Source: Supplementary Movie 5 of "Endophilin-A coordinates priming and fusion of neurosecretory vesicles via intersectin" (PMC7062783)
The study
The authors use cultured adrenal chromaffin cells from newborn mice, which release catecholamines from large dense-core vesicles, to ask whether proteins known mainly from endocytosis, endophilin-A and the scaffold protein intersectin-1 (ITSN-1), also have a part in exocytosis. They compare wild-type cells with cells lacking endophilins.

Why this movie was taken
It follows ITSN-1 in a living cell, alongside antibody staining of fixed resting and stimulated cells. One chromaffin cell, wild type according to the text, expresses ITSN-1 fused to EGFP, shown in greyscale; brightness reports where the fusion protein is. High-potassium buffer, which depolarises the cell and triggers exocytosis, is added during the movie; the legend says a red label marks the addition. A thin oval outline is drawn over the cell; its purpose is not explained. Single panel, 16 frames, played at 4 frames per second. Real frame interval, microscope settings and scale are not stated.

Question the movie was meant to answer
Does the distribution of ITSN-1-EGFP in the cell change after high potassium is added, and if so, where and when?

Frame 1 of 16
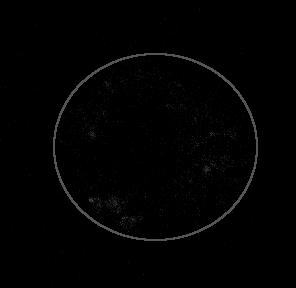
A chromaffin cell is a neuroendocrine secretor: it packs catecholamines into large dense-core vesicles, and depolarisation opens voltage-gated calcium channels so that calcium entry drives docked, primed vesicles to fuse with the plasma membrane. Spent membrane is then retrieved by endocytosis. ITSN-1 is a multidomain scaffold whose SH3 domains bind dynamin, synaptojanin and endophilin, and whose long isoform activates Cdc42 and so can promote cortical actin assembly. It could therefore serve either side of the cycle, retrieving membrane or preparing release sites. High potassium will test whether secretion itself redistributes it.

No stimulus label is visible yet, so the cell is presumably at rest. ITSN-1-EGFP is faint and patchy: a few small clusters stand out, the strongest grouped near one edge of the cell and others scattered singly on both flanks, over a weak diffuse signal. No continuous band follows the cell border, so there is no sign of broad enrichment at the plasma membrane. The middle is darkest, probably because the nucleus excludes the protein, though the focal plane is unknown. The clusters may be endocytic sites or scaffold assemblies on internal membranes; without a second marker they cannot be told apart, and signal this weak could hide a dilute cytosolic pool.

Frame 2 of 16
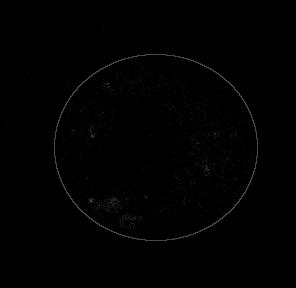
The resting distribution of ITSN-1 is holding its pattern: no stimulus label has appeared, and the main clusters are in the same places as before, grouped near one edge and scattered singly on both flanks, with the centre still dark. Clusters that keep their positions from one frame to the next are more likely to be anchored, on membrane or in a scaffold assembly, than to be freely drifting protein. Without the frame interval, though, I can't say how long they last. In other cells, clathrin-coated pits typically live for tens of seconds to a few minutes, so persistence here neither supports nor excludes endocytic sites.

A small extra spot inward of the edge group stands clearly above the noise of the dark centre, so it is probably a further ITSN-1 cluster, newly assembled or newly in focus; the slight shape changes of the others are too small to interpret in so weak a signal. The cell as a whole is about a tenth dimmer, probably from bleaching. ITSN-1 still forms no band along the cell border, which gives a baseline against which to judge the response to potassium.

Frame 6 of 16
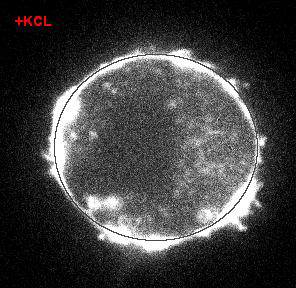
ITSN-1 is now concentrated at the cell periphery, in the frame labelled +KCl. Through the last resting frames its clusters kept their places, dimming somewhat, and outshone a border with no band; now a nearly continuous cortical rim, thickened into patches, is as bright as the brightest clusters or brighter. The dark centre and the background brightened enormously too, so gain or display scaling almost certainly changed and absolute levels can't be compared. Scaling alone would not produce the rim, though: internal clusters that now match it in brightness were the brightest objects at rest, while the places the rim now fills were as dark as background.

One internal cluster, beside a thick patch, is new in the same way, since its site was dark at rest. The paired clusters near one edge persist, which argues against a large focus shift, though not a small one. Depolarisation should admit calcium within milliseconds, and diffusion could carry a cytosolic pool to the cortex within seconds. ITSN-1 is probably being captured there by membrane-bound partners, either at release sites or for retrieval of fused membrane; fusion itself is not imaged. The change spans one frame step of unknown length. Small projections beyond the outline may be actin-rich ruffles, but could have been present yet too dim to see at rest.

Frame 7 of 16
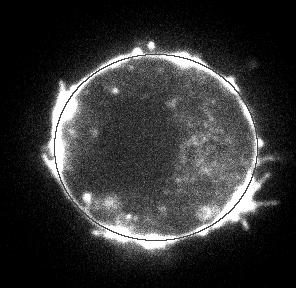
The cortex keeps its ITSN-1 after the +KCl label, which marked a single frame, has gone: the rim remains nearly continuous and its thick patches occupy the same sectors, so the enrichment is more than a one-frame flash. About half of the rim is saturated, so further recruitment or slow loss there would not show.

The new change is at the cell surface, where thin, finger-like processes now extend beyond the thick patch on one flank and short spikes rise from the opposite side. They appear longer although the whole image is darker, so brighter display does not explain them. They look more like filopodia than the ruffles I suggested. ITSN-1's long isoform can activate Cdc42, which drives filopodia in other cells, but the isoform and actin are unknown here, and a small focus shift could also bring existing processes into view.

Inside, one of the paired clusters has drawn together into a compact spot and shifted slightly, while its neighbour has dimmed no more than the cytoplasm around it; another spot has sharpened. These could be moving or remodelling membrane structures, or the same focus shift. No internal cluster can be followed to the rim, so a cytosolic source remains plausible but unproven.

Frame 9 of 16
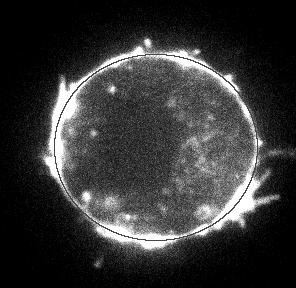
ITSN-1 stays at the cortex in a stable pattern while the cell's processes keep moving. The rim and its thick patches occupy the same sectors through this interval, so the protein is held, or replaced as fast as it leaves. That fits binding to membrane or cortical partners, but saturation still hides modest gain or loss. The interior shows no obvious further depletion, so the main redistribution seems to be over.

The processes behave like flexible filopodia. One beside the thick patch pivots about its base, while a fainter one now reaches farther from the cell, with its near end lost from view. That one may have grown or swung into the focal plane, and an isolated spot newly visible outside the opposite flank could be another process crossing the plane. Their ITSN-1 signal could be membrane-bound or simply cytoplasm filling them.

The internal clusters largely hold their places, and none moves to the rim. The remodelling I raised earlier is not continuing visibly.

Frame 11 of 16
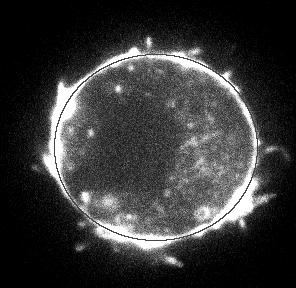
The cortex still holds its ITSN-1, now well past the single step in which the rim appeared. The thick patches keep their sectors and no gap opens, so the scaffold has neither dispersed nor visibly returned to the interior, although saturation still hides modest exchange.

One internal cluster, beside the thick patch with the finger-like processes, now looks like a small ring with a dimmer centre. ITSN-1 probably coats the surface of a vacuole-like or endosomal compartment there, though a knot of several small clusters would look similar. Another cluster drifts steadily along the border rather than toward it, consistent with a mobile carrier that is not feeding the rim.

The faint far-reaching process has curled into a hook, and one beside the thick patch has disappeared from view. A rod-like segment has emerged outside a neighbouring stretch of cortex, apparently unattached. Bending filopodia crossing the focal plane explain these changes better than shed fragments, but retraction is also possible.

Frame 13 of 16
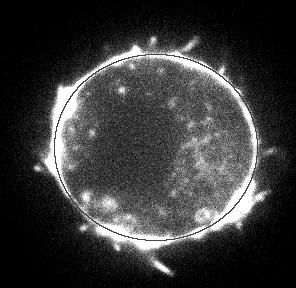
The cell keeps ITSN-1 at its cortex while its surface processes go on remodelling, so the scaffold's location is now stable even though the membrane around it is not. The rim stays continuous and the thick patches hold their sectors, with no visible return to the interior.

The rod outside the cortex has lengthened, and its inner end now reaches back almost to the rim, which favours an attached filopodium over a shed fragment. Another process has lengthened on the opposite side, while the hooked one has lost its curled tip and the one beside the thick patch is shorter. Mixed directions fit independent extension, retraction or tilting better than one focus shift.

The ring beside that patch is still in place, about as distinct as before although it was less so in between. Its persistence modestly strengthens the case for an ITSN-1-coated compartment. It could be a large endocytic vacuole, but I have not seen it form from the plasma membrane.

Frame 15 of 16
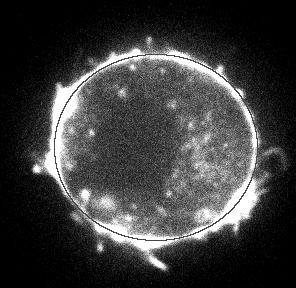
The cell still holds ITSN-1 along its cortex late in the recording: the rim is unbroken and the thick patches keep their sectors. The interior looks somewhat brighter, but the dark centre has brightened in step, so a general or display-wide rise explains this better than ITSN-1 leaving the rim. Recruitment therefore looks like a sustained shift rather than a brief pulse, at least within the limits of saturation. Whether it tracks continued secretion or membrane retrieval isn't visible.

The surface processes remain flexible and mobile. The rod's inner end now joins the rim and its tip lies closer to the cell, so it is attached, and has tilted or partly shortened. The faint hooked process shows its curve again, now as a wider open loop. Its earlier missing tip had probably left the focal plane rather than retracted. Such bending suggests a thin, compliant actin bundle or membrane tube, though neither is labelled. The process that had lengthened on the opposite side has gone from view.

The ring beside the thick patch has blurred into a diffuse cluster, so the case for a coated vacuole is weaker than I said; it may have tilted, changed shape or shifted out of focus.

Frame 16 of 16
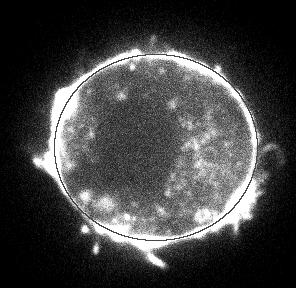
The cell ends the recording with ITSN-1 still held at its cortex: the rim stays unbroken and its thick patches keep their sectors. The movie's answer is therefore a redistribution from patchy to cortical, first seen in the single frame labelled +KCl and maintained afterwards. The interior is brighter again, about a third above its level just after that frame. The dark centre has risen by the same proportion, so this is probably a general or display change. The rim has gained less, but much of it is at the display ceiling, so a modest return to the interior can't be excluded. The label marks the addition and says nothing about how long the cell stays depolarised, so I can't say whether retention needs continuing calcium entry. One cell without a buffer-only control also leaves a mechanical or focus contribution open.

Surface processes still move. On one flank, a spot just off the rim is now the tip of a tapered process continuous with it, supporting attachment. Nearby, a diffuse spot has become compact and lies farther along the border, probably a process tilting through focus.

The cluster beside the thick patch shows at most a hint of a dimmer centre, so the ring is not clearly back; a coated compartment remains plausible but unproven.

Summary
Chromaffin cells secrete catecholamines when depolarisation admits calcium and dense-core vesicles fuse, then retrieve the added membrane. ITSN-1 scaffolds endocytic proteins and could serve either step; in other work its long isoform is found at exocytic sites in chromaffin cells, and chromaffin cells from ITSN1-null mice secrete less (PMC3753573). In the resting, unlabelled frames (1 to 5), ITSN-1-EGFP formed a few faint, slowly dimming clusters around a dark, probably nuclear, centre, with no cortical band. In frame 6, the only one labelled +KCl, it formed a nearly continuous cortical rim with thick patches, as bright as the brightest internal clusters or brighter. Up to frame 16 the rim persisted and its main patches kept their sectors, so ITSN-1 is probably retained by membrane or cortical partners, or replaced as fast as it leaves. The interior brightened by about a third from frame 7 to 16, but the dark centre rose equally, so this is probably not return from the rim. From frame 7 thin processes lengthened, bent and tilted, and one internal cluster looked like a ring, most clearly in frames 10, 11, 13 and 14. The internal clusters largely stayed in place and none was seen feeding the rim. Real times are unknown because the frame interval is not stated. Fusion, calcium and endocytosis were not imaged.

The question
Yes, the distribution changes: ITSN-1-EGFP goes from patchy internal clusters without a rim (frames 1 to 5) to strong cortical enrichment at frame 6, which lasts to frame 16. The movie answers where clearly, but when only as within one frame step, and cause only partly. Display gain almost certainly changed at the same step. Scaling alone would not create the rim, because internal spots equally bright in frame 6 were already the brightest resting features, while the rim's places were as dark as background. The outline covering the resting border is a thin line, except in frame 1, so it could hide only a rim far thinner than the later one. Saturation hides later gains or modest losses, and the source pool is untraced. One cell without a buffer-only control cannot exclude focus or mechanical effects, or separate a role in release from one in retrieval.

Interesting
First, the rim is uneven, with thick patches in fixed sectors (frames 6 to 16). They could be release or retrieval zones, or simply folded membrane. In the paper's membrane-dye movie of another wild-type cell, a thick patch with fuzzy projections is already present before potassium is due, which makes folded membrane a serious explanation. I am confident of the pattern, not its meaning. Image ITSN-1 with a membrane dye and a vesicle-fusion reporter, using TIRF for the cell's footprint.

Second, filopodia-like processes containing ITSN-1-EGFP move after stimulation (frames 7 to 16). ITSN-1's long isoform might promote them through Cdc42, but they may have existed unseen at rest. Their movement is clear; their induction is uncertain. Compare z-stacks with an actin marker before and after potassium, with buffer-only and Cdc42-inhibited controls.

Third, the ring-like cluster beside a thick patch may be an ITSN-1-coated vacuole or endosome, perhaps from bulk retrieval. Its site was dark at rest and bright in frame 6, so it appeared in the same step as the rim, either by recruitment or by coming into focus. Confidence is low to moderate, since clustered spots could look similar and the dim centre is not distinct in frames 12, 15 and 16. Test with a fluid-phase tracer added with potassium, endosomal markers and correlative electron microscopy.

